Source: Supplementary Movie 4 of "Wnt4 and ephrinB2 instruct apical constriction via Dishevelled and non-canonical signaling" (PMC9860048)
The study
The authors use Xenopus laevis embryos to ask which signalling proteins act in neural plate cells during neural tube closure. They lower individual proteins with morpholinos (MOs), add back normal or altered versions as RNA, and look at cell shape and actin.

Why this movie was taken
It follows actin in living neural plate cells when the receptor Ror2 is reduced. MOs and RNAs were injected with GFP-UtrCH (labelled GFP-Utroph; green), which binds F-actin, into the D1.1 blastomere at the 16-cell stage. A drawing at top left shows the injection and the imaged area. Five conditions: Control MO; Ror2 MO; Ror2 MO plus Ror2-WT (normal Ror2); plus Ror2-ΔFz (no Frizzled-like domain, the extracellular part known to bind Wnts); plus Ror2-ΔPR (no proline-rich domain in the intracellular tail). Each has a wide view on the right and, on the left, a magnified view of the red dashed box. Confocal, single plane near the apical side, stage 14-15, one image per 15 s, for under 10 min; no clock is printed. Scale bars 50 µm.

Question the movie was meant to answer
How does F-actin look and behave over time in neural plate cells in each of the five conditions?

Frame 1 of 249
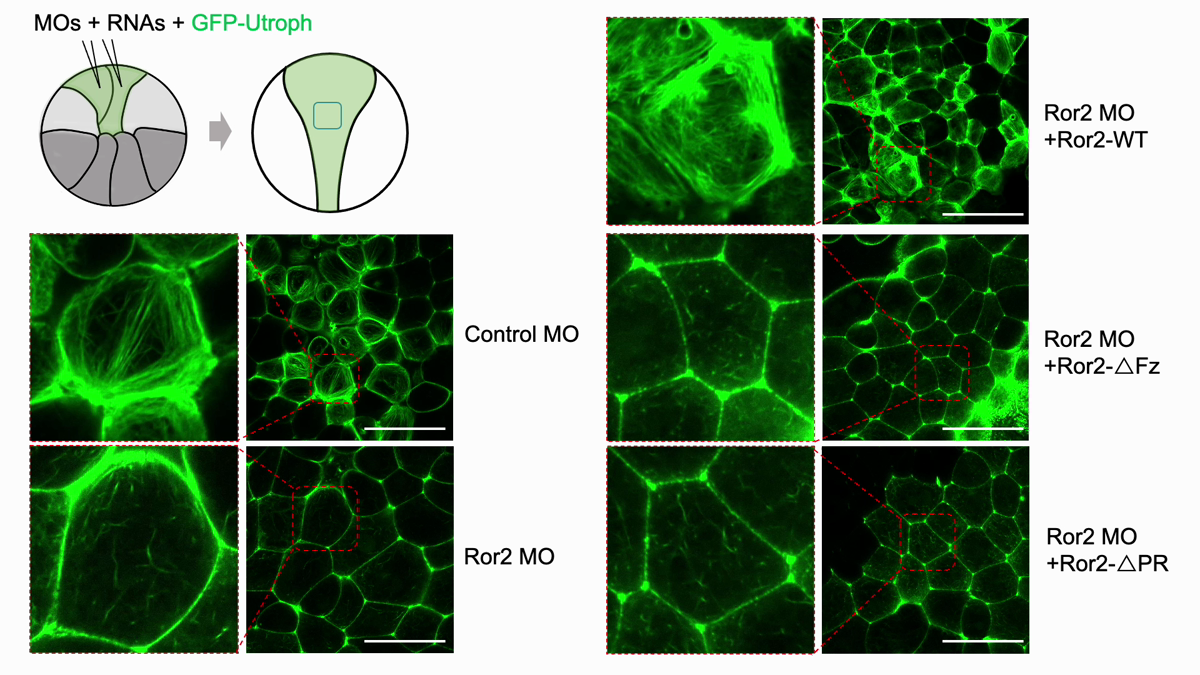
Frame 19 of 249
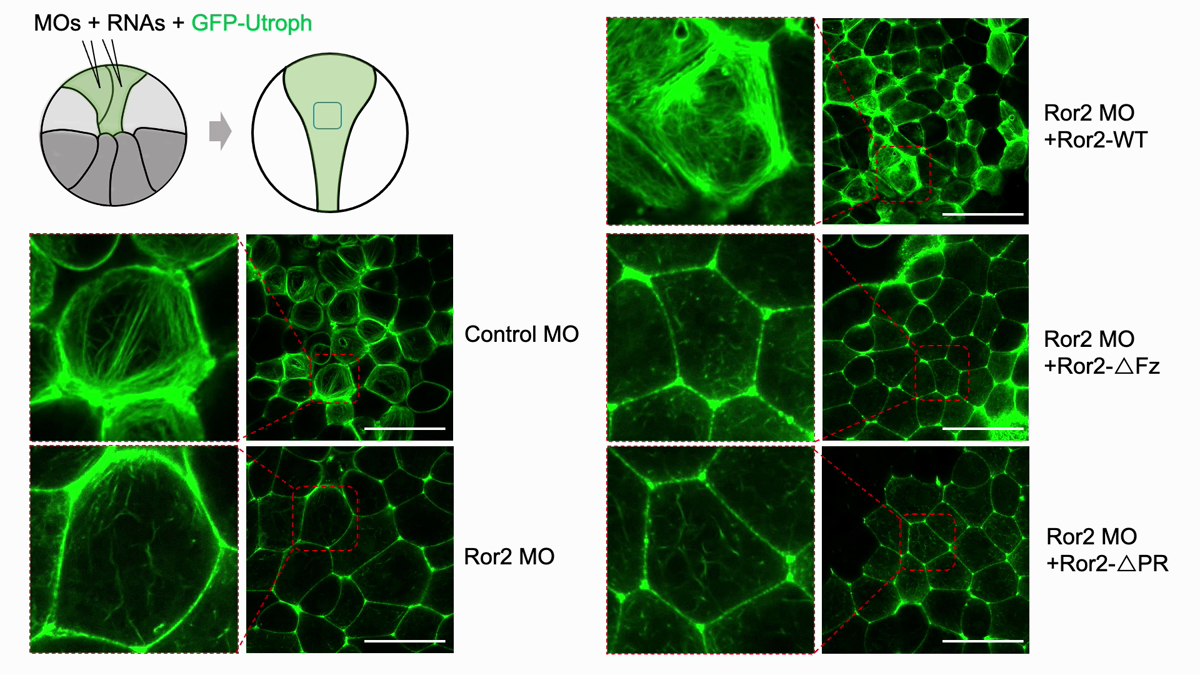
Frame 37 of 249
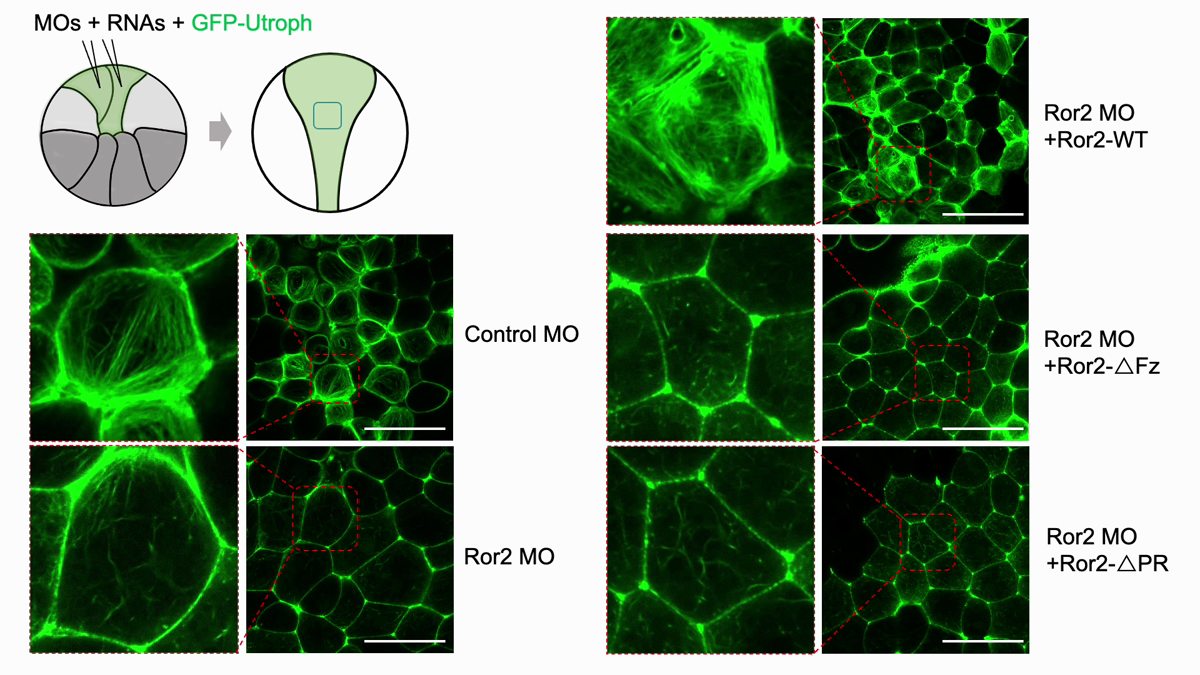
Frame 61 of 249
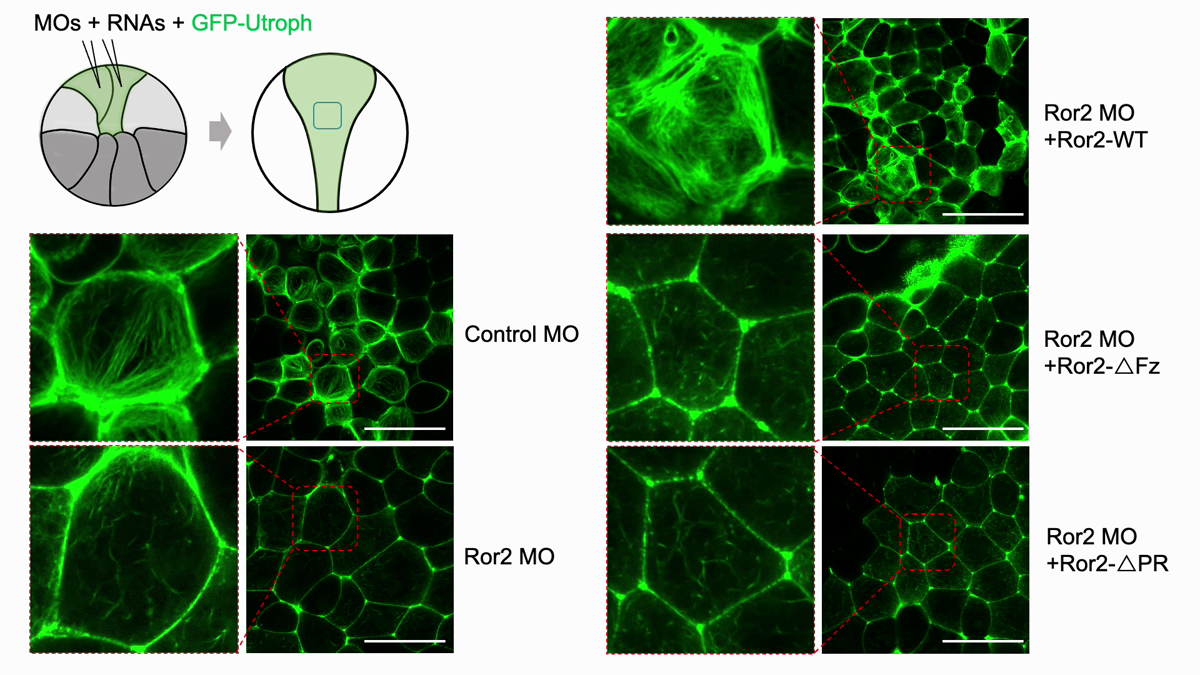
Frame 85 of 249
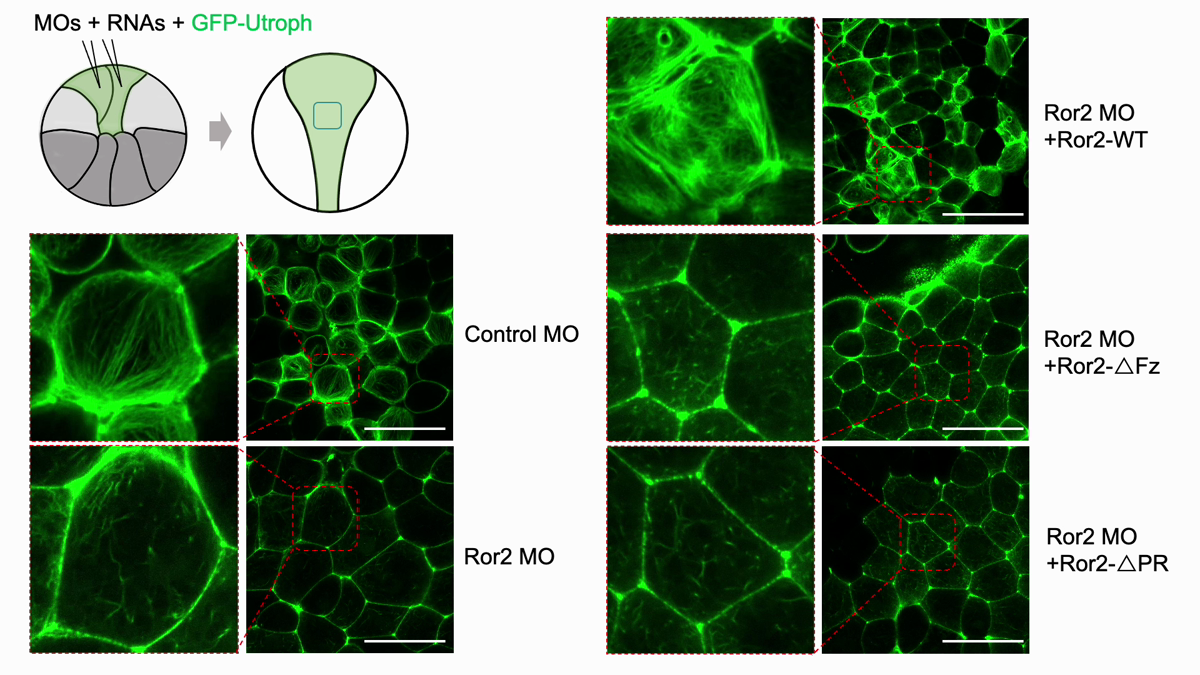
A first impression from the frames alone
A long, winding, forked actin filament persists without visible anchorage at both ends. The depleted cell keeps at least one curved mid-apical filament through about 9.5 min of usable images. Its shape, forks and loops change while short pieces around it are exchanged. The control's long bundles are straight and reach junctions. Sparse medial actin after Ror2 loss is therefore not simply short-lived actin. Inference: crosslinking, alignment or end attachment fails while some filaments or thin bundles remain protected from disassembly. The curvature suggests slackness, but tension is not shown. An out-of-plane anchor, or a membrane ridge coated with actin, could look the same.

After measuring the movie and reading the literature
One long-lived actin strand after Ror2 loss
In the one magnified frog neural plate cell depleted of the receptor Ror2, a bent, forked actin strand stays visible in all 39 images over about 9.5 minutes while much of the thin actin around it changes faster, but whether Ror2 loss causes this, and whether the strand is slack or pulled, is untested.

Neural plate cells narrow their tops by building actin bundles across the apex, and the paper reports few such bundles without Ror2. Is the thin actin that remains merely short-lived?

In the single magnified Ror2 MO cell, not all of it. One bent, forked strand is visible in 39 of 39 images over about 9.5 min, with little drift and no splices. A path tracer found signal along 71-100% of its central 12 um each time, against a mean of 29-45% in filament-free strips, and the line moved about one pixel between images. The junctions dimmed; the strand did not.

How special is it? My first comparison, with two quiet areas, overstated the contrast. Tiling the apex showed that a second strand lasts as well. With both strands and an upper arch masked, the remaining actin correlates at 0.20 after two minutes, against 0.43 around the strand, and none of 34 tiles reaches 0.43. Durability is therefore graded, with a few lasting structures.

The strand is modestly bent: contour over chord 1.05, against 1.007 for a control bundle. It rarely touches a junction directly in this plane, yet faint arches sometimes link it to the peripheral array. It kinks where a side branch joins: the turn rises from 2 to 26 degrees and tracks branch brightness (rho 0.71, circular-shift p 0.03). But the kink begins five images before the branch is detected, and the paper's Supplementary Fig. 2g shows active myosin strongly reduced in Ror2 morphants. Pull, zippering and slackness all remain open.

A similar network occurs in the one Ror2-dPR cell (40/40 and 39/40 images for two strands). None of five loss-type cells in Movies 3 and 6 matches it, and control bundles last about as long. So persistence cannot be assigned to Ror2 loss.

The best explanation is a sparse network in which a few thin, linked bundles outlast their surroundings. A membrane fold, organelles under the cortex, or an anchor outside the imaged plane are not excluded; no membrane or myosin marker, z-stack, photobleaching or cutting is available.

Fig. 2c shows these cells as stills, with the lines unmarked and no lifetimes. The nearest paper opened shows that anillin stabilises and shapes medial-apical actin in Xenopus epithelium. What is left as new is a description in one cell, with one likeness, of a lasting strand after Ror2 loss.

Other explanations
(1) Actin-coated membrane fold or ridge, or strand draped round organelles (about 20%). FOR: smooth curves, a 3 um ring, strands skirting dark round areas in dPR; a kink that precedes its branch. AGAINST: forks come and go and the upper third dissolves. Not excluded: no membrane marker.
(2) Slack, poorly anchored thin bundle, the first reader's view (about 15%). FOR: bow of 1.5 um, free-looking lower end, few p-MLC-positive cells in Ror2 morphants. AGAINST: kink localised at a branch; lateral jitter 0.7-1.2 px, like the control bundle's 0.8-1.1, though near tracing error.
(3) Out-of-plane anchor (about 12%). FOR: single plane, faint arches. AGAINST: branched, kinked middle unlike the straight control bundle.
(4) Repeated reassembly along one line: not separable; 1 px steps show that the structure persists, not its subunits.
(5) Imaging artefact (under 3%): drift, splicing and null strips checked; compression blocks affect the dim background. Part of the kink signal could be the tracer being drawn into the branch root.

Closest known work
Nearest: PMC6424563 (opened at passages), Xenopus gastrula epithelium. Anillin structures medial-apical actomyosin; knockdown drastically reduces medial F-actin; overexpression makes long, circular or spanning bundles and lowers actin exchange (recovery 57% against 77%). Same: medial-apical actin with differing stability and bundle shape. Differs: stable bundles come from excess anillin, carry myosin and raise tension; not Ror2, not neural plate. Left as new: only the description of a lasting bent, forked strand within the sparse apex of one Ror2-depleted cell, with a likeness in one dPR cell.
PMC9010020 (opened at passages): many shroom3 crispant cells still accumulate medial actin yet may fail to constrict; mean intensity only.
PMC7877910 (opened at passages): myosin pulses build cortical bundles in cultured cells; blebbistatin almost abolishes them.
PMC12448316, PMC11576107 (opened at passages): neural plate actomyosin and PCP; no filament persistence in passages read.
PMC9860048: source paper.

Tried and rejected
Measurements against my reading: (a) whole-apex ridge correlation does not separate conditions (after 8 images Ror2 MO 0.39, dFz 0.38, controls 0.27-0.40, dPR 0.54, ephrinB2 MO 0.07), so no lifetime effect of Ror2 loss is claimed. (b) My first selectivity contrast (0.43 against 0.06) used unrepresentative areas; tiling and masking reduced it to 0.43 against 0.20. (c) The whole-stretch kink/branch test failed (rho -0.12); the local test is post hoc, and its timing puts the kink first (17 against 22). (d) 0 of 5 loss-type cells in Movies 3 and 6 match. (e) p-MLC is low in Ror2 morphants, against a myosin pull. (f) The largest-component test was 30/32 in one control but 13/51 and 1/34 in two dense controls, so it is only supportive. (g) The longest-run tracer is broken by gaps (6-22 um); length change is not interpreted. (h) The column tracer in Wnt4 MO + Wnt5 scored 0/31 images above 70% (mean 0.38); its fixed threshold was too high for that dim panel, so the adaptive test was used.

